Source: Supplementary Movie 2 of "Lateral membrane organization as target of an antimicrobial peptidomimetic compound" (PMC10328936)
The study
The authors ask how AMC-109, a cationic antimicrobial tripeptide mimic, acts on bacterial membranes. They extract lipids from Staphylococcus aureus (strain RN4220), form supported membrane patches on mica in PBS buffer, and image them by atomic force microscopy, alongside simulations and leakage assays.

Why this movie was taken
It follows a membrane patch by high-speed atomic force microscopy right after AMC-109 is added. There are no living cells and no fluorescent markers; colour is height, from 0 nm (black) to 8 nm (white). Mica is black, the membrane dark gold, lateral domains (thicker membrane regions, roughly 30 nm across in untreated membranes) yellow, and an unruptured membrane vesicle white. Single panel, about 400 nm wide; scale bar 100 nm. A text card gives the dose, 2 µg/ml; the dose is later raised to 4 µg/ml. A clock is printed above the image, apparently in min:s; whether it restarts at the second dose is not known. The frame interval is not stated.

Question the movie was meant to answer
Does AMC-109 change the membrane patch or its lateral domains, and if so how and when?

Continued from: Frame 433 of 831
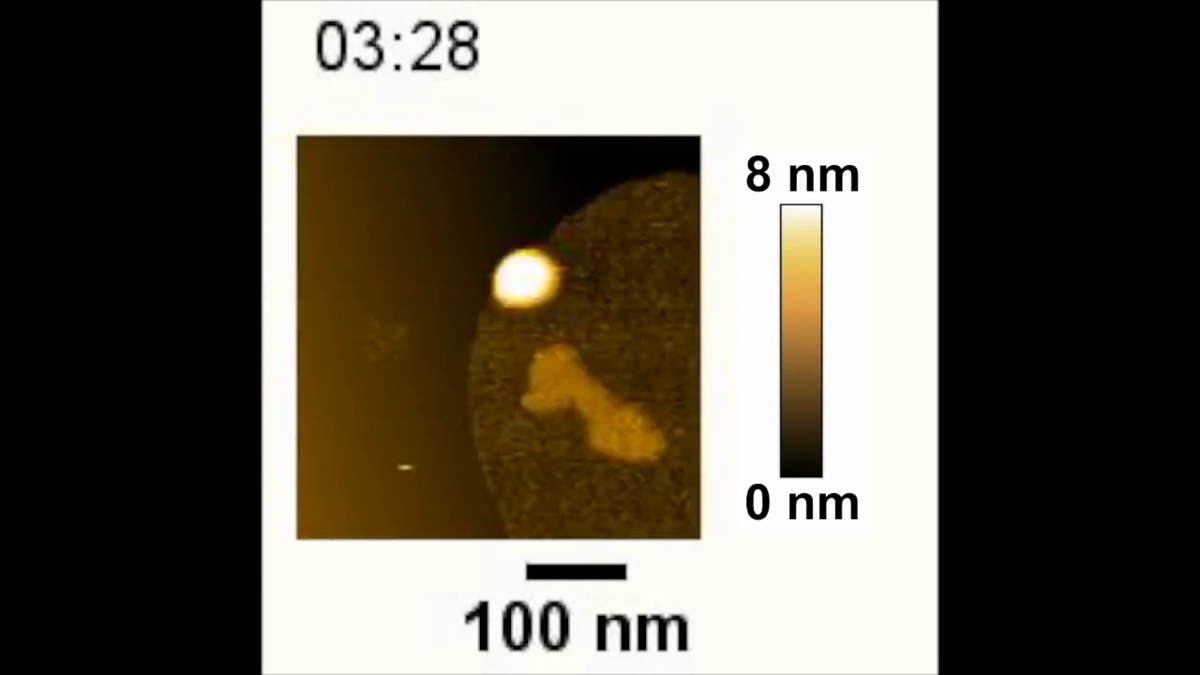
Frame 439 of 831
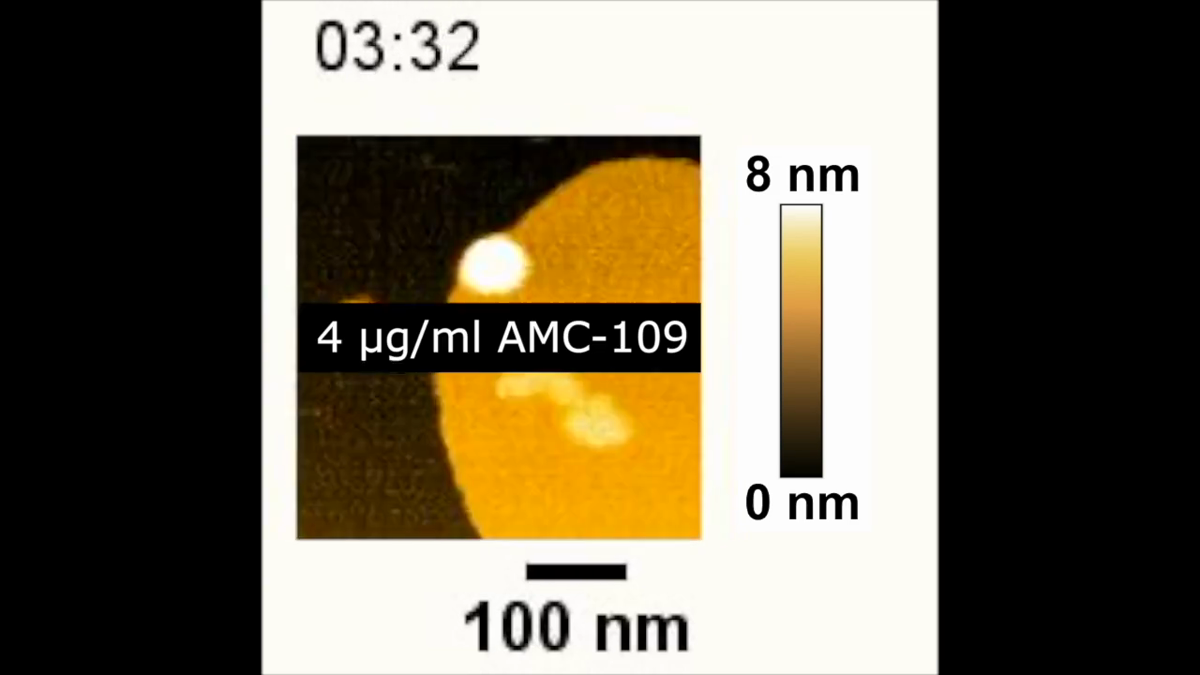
The bilayer and its remaining thick domains survive the first seconds of the move to 4 µg/ml AMC-109. The clock runs on through the change, so this is a further dose on a patch that 2 µg/ml has already altered. The 03:30 scan is off the height scale, perhaps because adding drug disturbed the probe, and says nothing about the lipids.

By 03:32 the patch stands well above mica again, with a smooth rim, its vesicle and no hole in the visible part. The thinner bilayer still stands about 3.8–4 nm above the mica. The small patch on mica shows its edge above the dose label, confirming that it was not stripped away. The visible part of the thick strip keeps a lobed outline. Its far lobe may be slightly smaller, but the label hides the rest. The extra drug has probably had little time to bind.

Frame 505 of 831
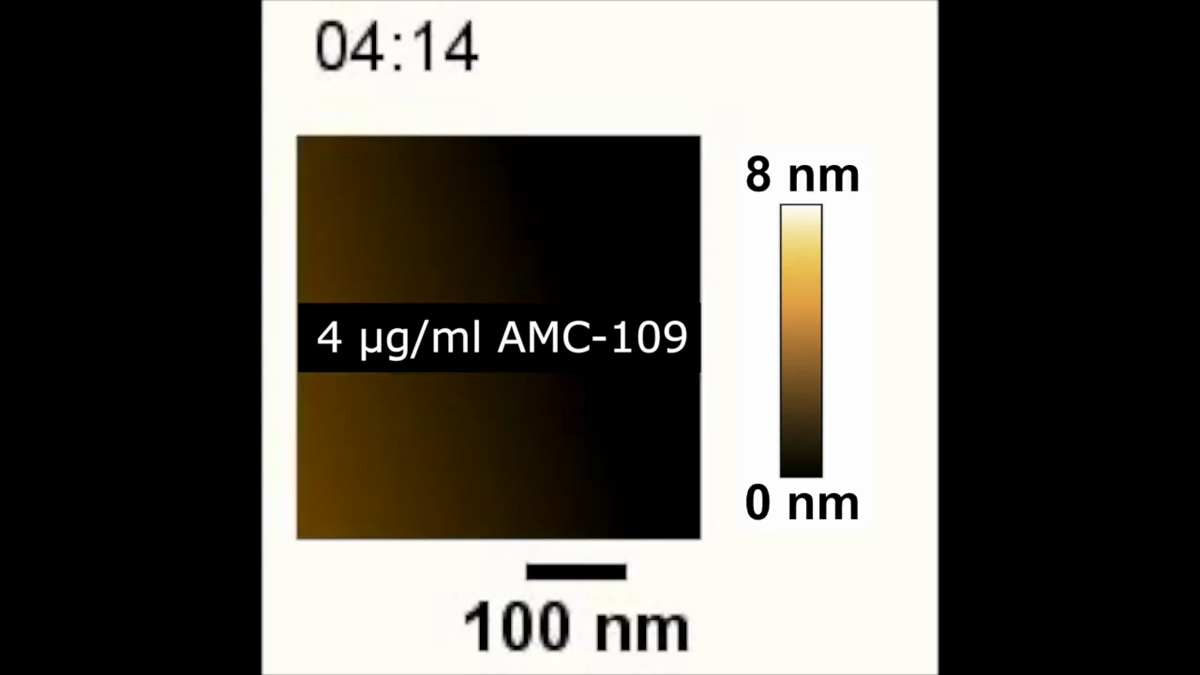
The remaining thick lipids keep giving way to the thinner bilayer at 4 µg/ml, while the patch stays whole. The strip's far lobe changes little through 03:46, but by 04:00 it is clearly smaller, and through 04:10 it remains so, with a thinner connecting neck. Its borders stay distinct, so lipid is probably still escaping at the edges as bound drug favours mixing. The pace is not obviously faster than at 2 µg/ml, so I cannot credit the higher dose alone.

As the field shifts, nearly 90 nm more of the patch interior comes into view, and it holds no large thick domain. That weakens, without excluding, my alternative that lost lipid was ripening into domains out of view.

The bilayer stays smooth-rimmed and free of resolvable holes through 04:10, with its vesicle attached. Its height above mica stays near 3.8 nm, so it has not yet thinned measurably under the second dose. The bright 03:54 scan is a baseline jump, and at 04:12 and 04:14 the probe has probably lost the surface, so those scans are not membrane loss.

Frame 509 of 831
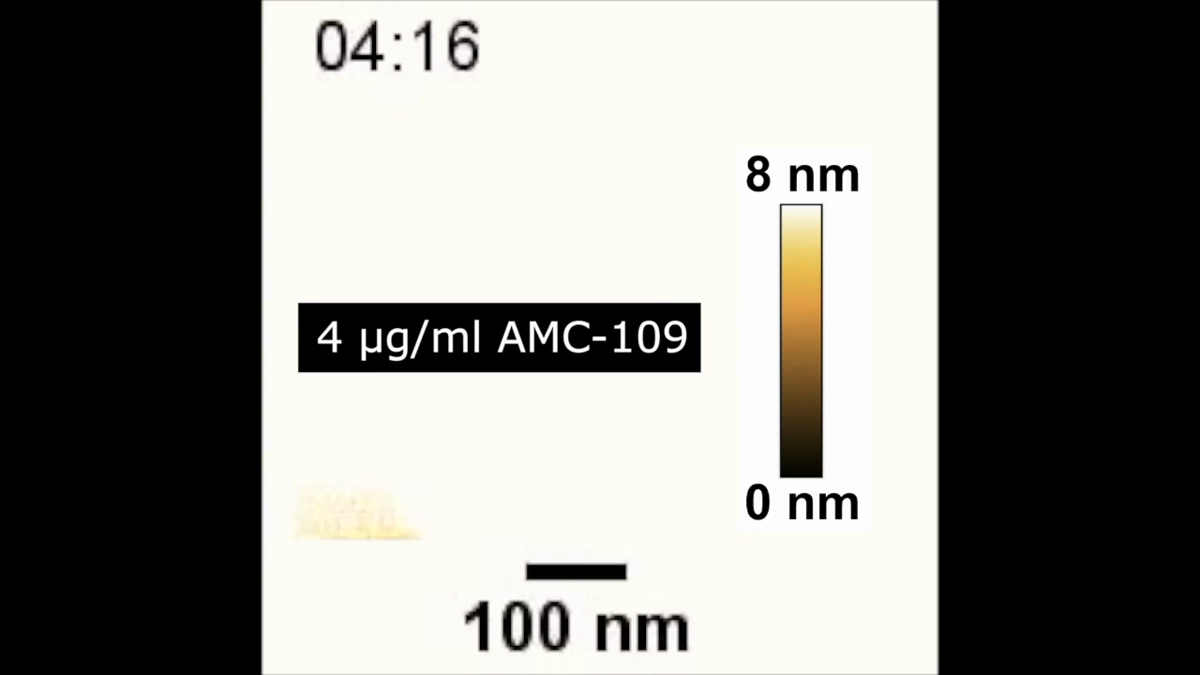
The membrane's state cannot be read in this interval, so the last dependable view is still 04:10, when the bilayer was whole and a shrunken strip of thick domains remained. The measured height swings from near the bottom of the scale at 04:14 to above 8 nm almost everywhere at 04:16. Lipid cannot have done this: a single bilayer is only about 4–5 nm thick, and the off-scale reading also takes in ground that was bare mica. The one corner back within range shows no recognisable rim or domain, so it says nothing about lipid sorting or rupture.

Several bad scans in a row, from 04:12 on, suggest the probe or the fluid around it was disturbed, perhaps by the 4 µg/ml drug mixing in or being added only now. If so, the domain loss I placed at 4 µg/ml may partly be a continued response to 2 µg/ml, which would fit its unaccelerated pace. The next level scan must show whether the strip survived.

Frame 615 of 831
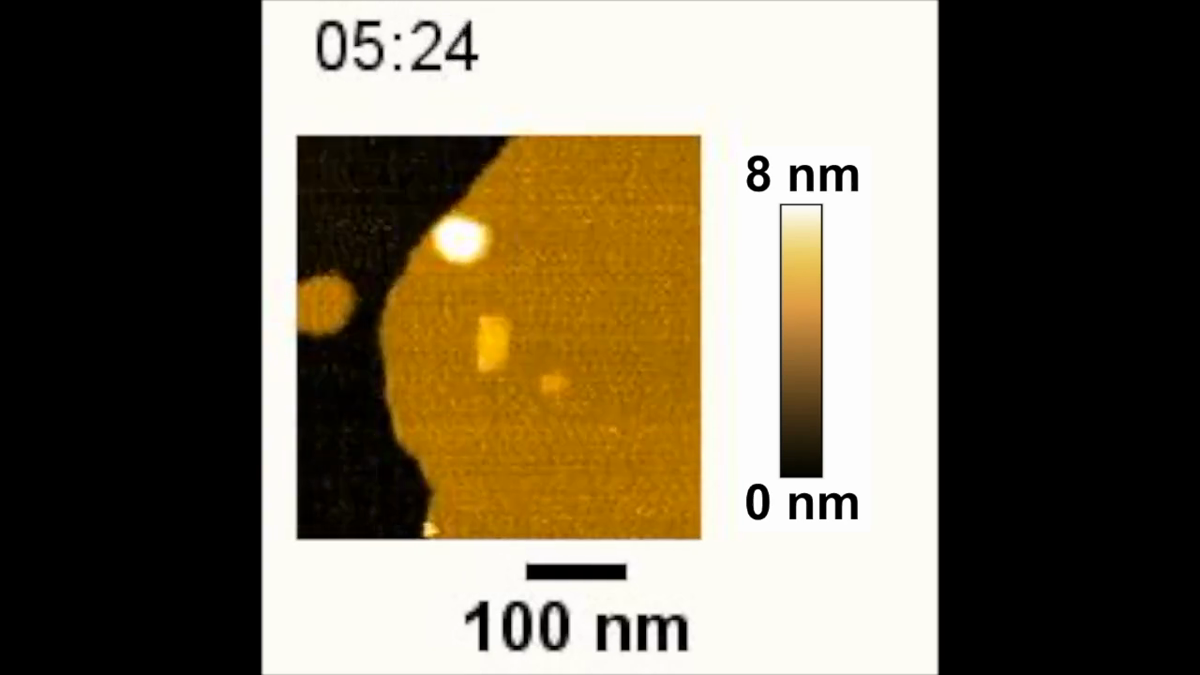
The bilayer begins to spread and thin while the last thick lipids keep dissolving. The strip survived the bad scans, then broke in two: its lobes still share a narrowing neck at 04:28 but are separated by thinner membrane by about 04:32. The neck probably vanished first because lipid could escape from both of its close sides. The smaller island rounds up, shrinks to roughly 25 nm and by 05:12 also stands lower. The larger one loses about a fifth of its area after 04:52, reaching about 30 by 55 nm, but stays tall, so a baseline shift cannot explain the other's fading. Lipids may therefore be mixing throughout the smallest island as well as at its border.

From about 05:04 the rim bulges outward. Its gap to the small neighbouring bilayer, steady near 54 nm until then, narrows to about 35 nm by 05:24, and the thin bilayer's height above mica slips from about 3.8 to 3.5 nm. Wider and thinner fits AMC-109 inserting among the lipids; a drug film on the mica or a harder-pressing probe could lower the height but would not move the rim. The vesicle has shrunk only slightly, so its lipid cannot be the main source. The unbroken surface argues against rupture or bulk stripping.

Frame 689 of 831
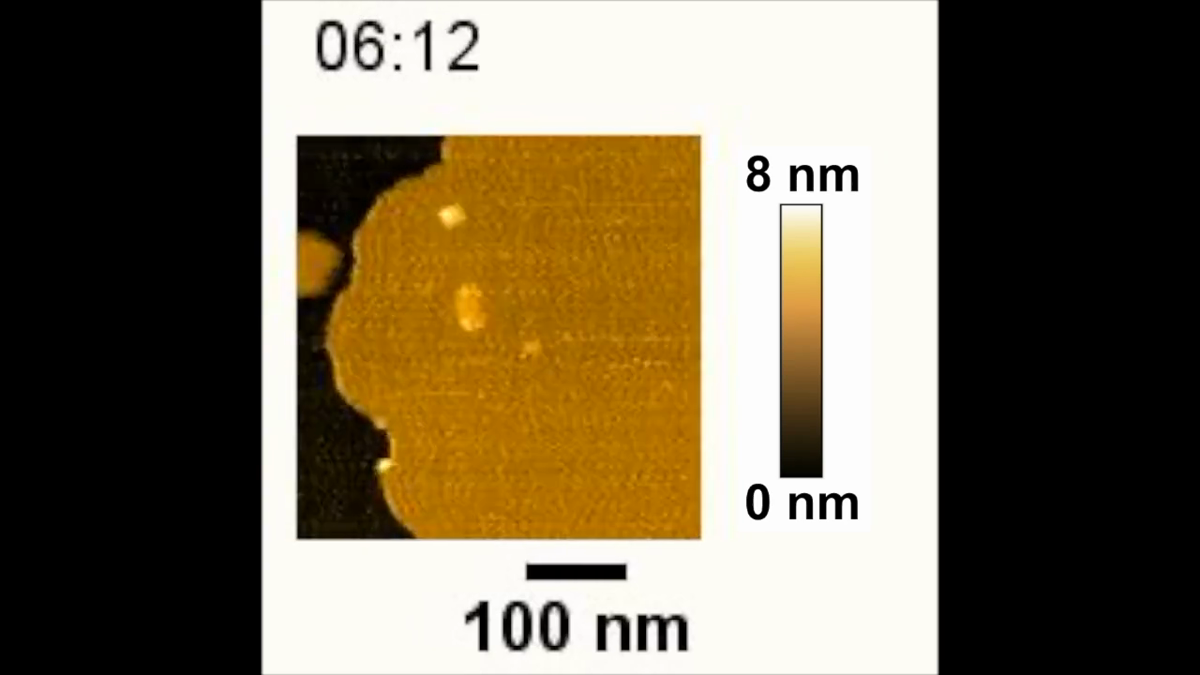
The rim vesicle is now giving up its material while the flat bilayer goes on spreading over mica. The vesicle shrinks from about 50 to 20 nm wide by 05:44, then to about 15 nm, and stands lower. The nearby rim advances, so the remnant lies about 50 nm from the nearest rim, compared with about 30 nm before. Lipid probably drains gradually into the patch instead of being released in a burst, though some could enter the fluid.

The vesicle cannot explain all the spreading. The rim was already advancing before this fast loss, it advances away from the vesicle too, and the small neighbouring bilayer, with no vesicle in view, has grown by about 30 percent since 03:20. Meanwhile the thin bilayer stands only about 3.3 nm above mica, against about 4.1 nm at 02:08. Inserted AMC-109 probably widens and thins the bilayer. The rim moves unevenly, perhaps held back by small deposits on the edge.

The small thick island fades to a trace, and the larger one shrinks modestly to about 28 by 48 nm. Domain lipids thus probably continue mixing, while the expanding, hole-free bilayer argues against bulk lipid stripping.

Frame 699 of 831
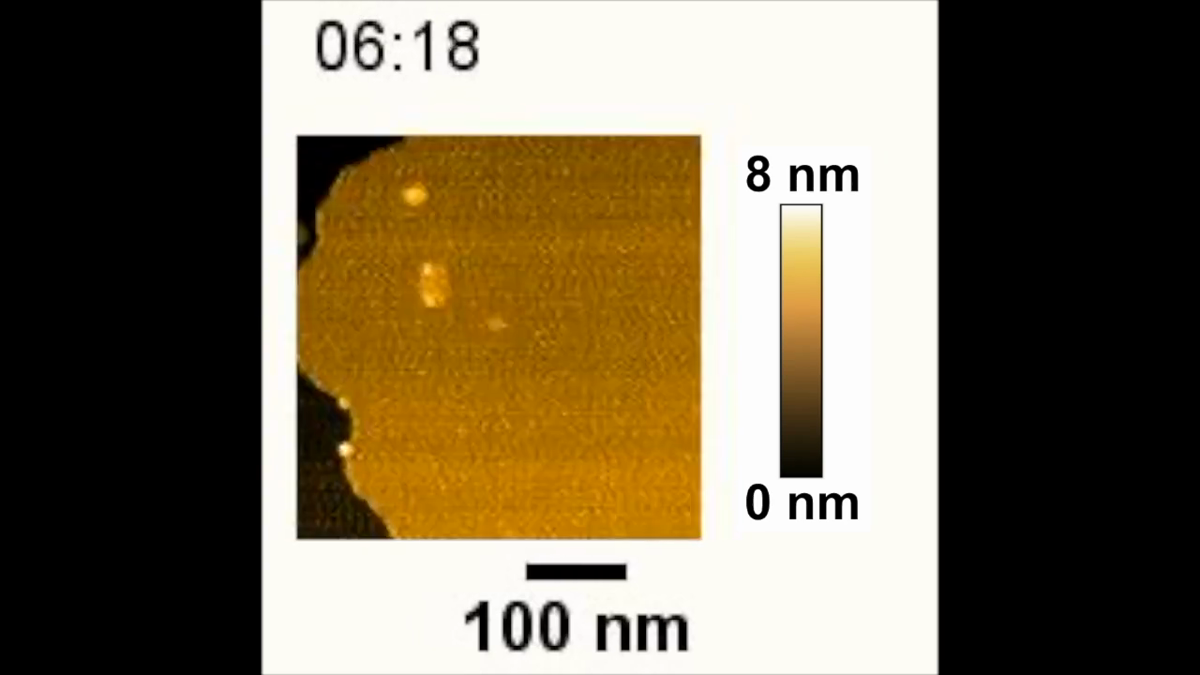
The bilayer and its last thick domains come through these six seconds essentially unchanged, so lipid mixing and spreading are both slow on this timescale. Once the shift of the field is allowed for, the rim keeps its outline and its gap to the small patch on mica. The vesicle remnant keeps its width and its distance from the rim, so the fast phase of vesicle loss and patch expansion has probably ended, or at least slowed.

The small island's faint trace recurs in each readable scan, which suggests that a little thick lipid, or a drug–lipid cluster, really remains there. The larger island keeps its size, about 28 by 46 nm. By 06:18 its ends stand taller than its middle, which could be early mixing at its centre, but one scan is too little to tell.

The membrane did not thin at 06:14: the whole height baseline fell, then jumped off scale at 06:16. Still no hole opens.

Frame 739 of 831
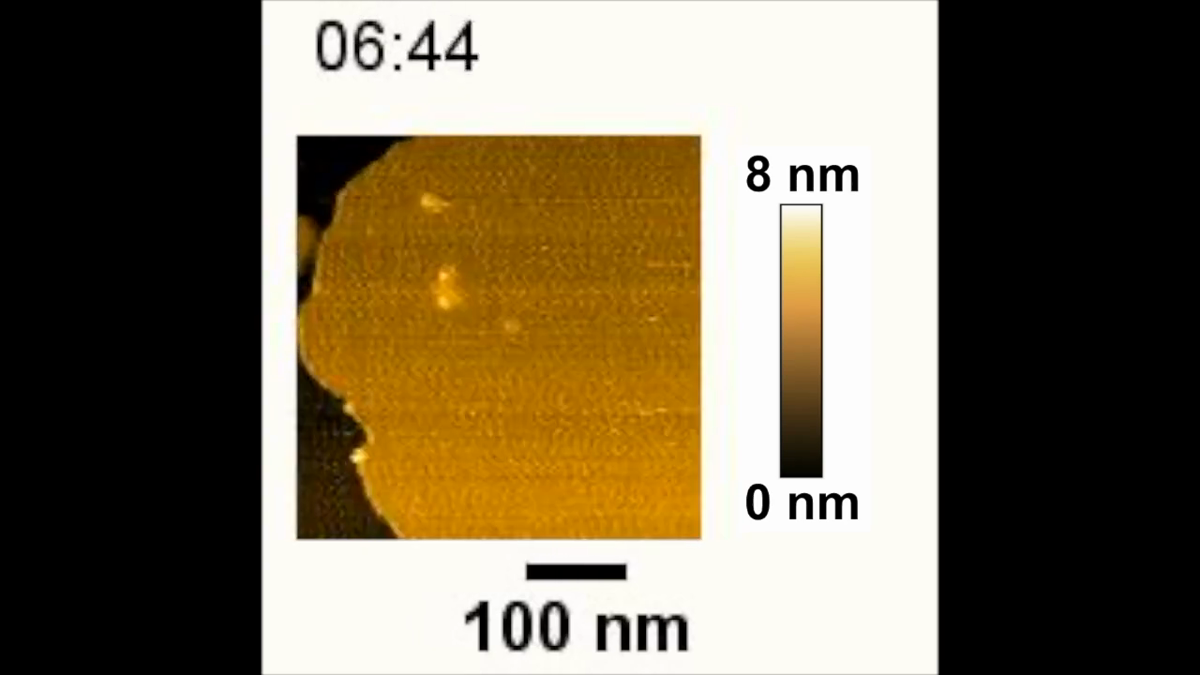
The vesicle remnant is probably losing its last compact structure, while the patch creeps slowly toward its neighbour. The remnant remains a compact mound through 06:34, becomes smaller and uneven by 06:40, and is low and tapered at 06:44. Its lipid may be draining into the patch as before, or a loosened remnant may be yielding to the probe. The deposit on the rim also gains a tail at 06:40, so altered probe tracking may account for part of the shape.

The larger thick island stays within scan variation of about 30 by 46 nm, so its lipids are mixing slowly if at all. Its ends stand taller in several scans, yet its middle fills in again at 06:40, so mixing from the centre is not established. The small island's trace persists, suggesting that a little ordered lipid or a drug–lipid cluster resists dissolution. Rapid spreading is over, but the rim nearest the remnant still advances by roughly 10–15 nm, and its gap to the neighbouring bilayer narrows from about 15 nm to well under 10 nm. The thin bilayer now stands only about 3 nm above mica, so insertion of drug probably still widens it slowly. No hole opens at 4 µg/ml.

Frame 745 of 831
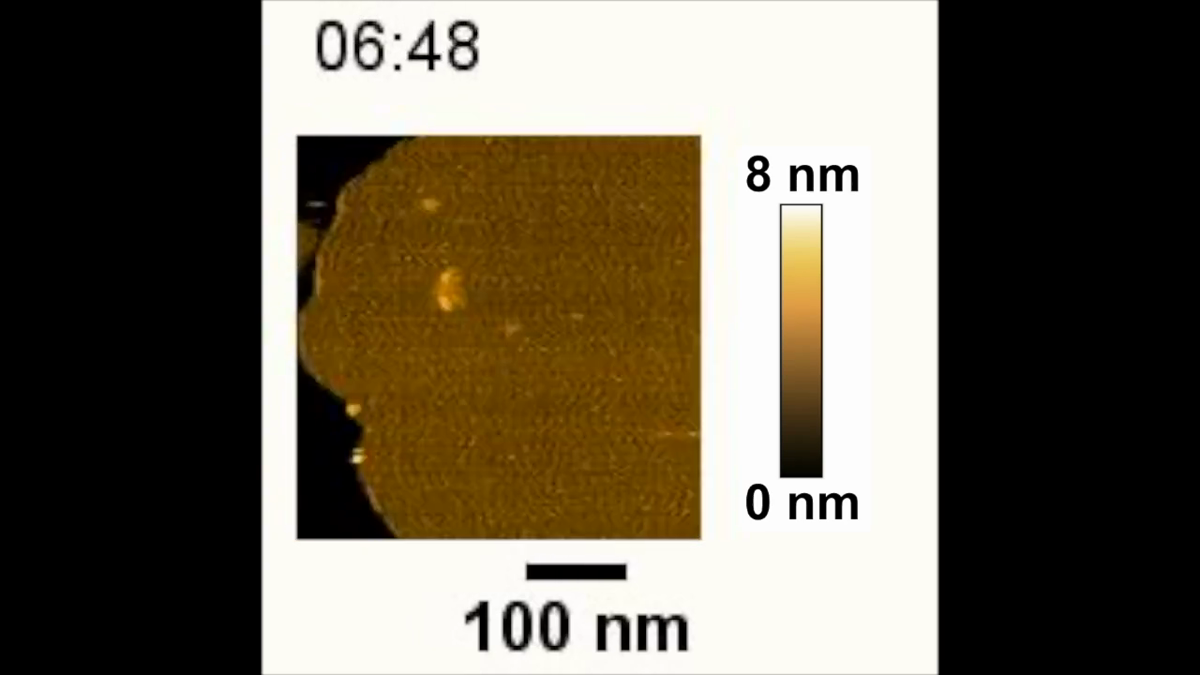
The vesicle remnant is still losing material, while the bilayer and its last thick domains stay essentially as they were. At 06:44 the remnant was a tapered mound about 30 nm long, and by 06:48 it is a low spot nearer 20 nm. Most of its lipid has probably already drained into the patch. The probe may be helping: a short streak on the mica lies level with the remnant along the scan direction, which could be loose material being dragged, or just a tracking slip.

The larger thick island remains about 30 by 43 nm, within scan-to-scan variation. The small island's faint trace also persists, so the last ordered lipid is mixing very slowly.

The bilayer did not thicken at 06:46 or thin at 06:48, because mica and membrane shifted together. The rim holds its shape, only a few nanometres from the neighbouring bilayer, and no hole opens.

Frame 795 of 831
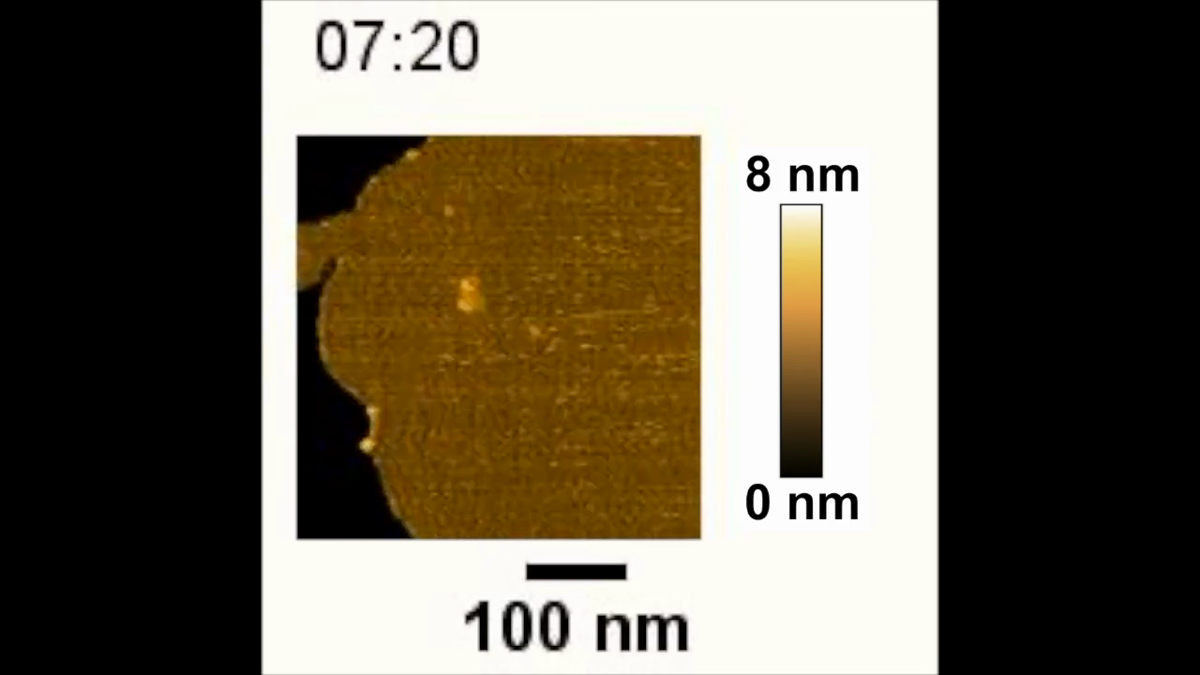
The patch has fused edge to edge with the small neighbouring bilayer on the mica. The gap between them has been only a few nanometres since about 06:50; a thin line still separates them at 07:14, though it is already only partly sunk, and by 07:16 they are joined. By 07:20 the neck is roughly 40–45 nm wide and as high as the thinner membrane, leaving a narrow cleft beside it. Expansion of both bilayers brought their rims together. An exposed bilayer edge costs energy, so once the rims touched, joining them probably let lipid flow in quickly and widen the contact. AMC-109 may have helped by driving that expansion, but touching bilayers can merge without drug. The rest of the rim keeps its shape, so this is a local merger, not renewed rapid spreading.

The larger thick island stays within scan variation of about 30 by 45 nm, so any lipid mixing there is slow. The vesicle remnant dwindles to a spot near 10 nm, while the small island's trace persists. No hole opens.

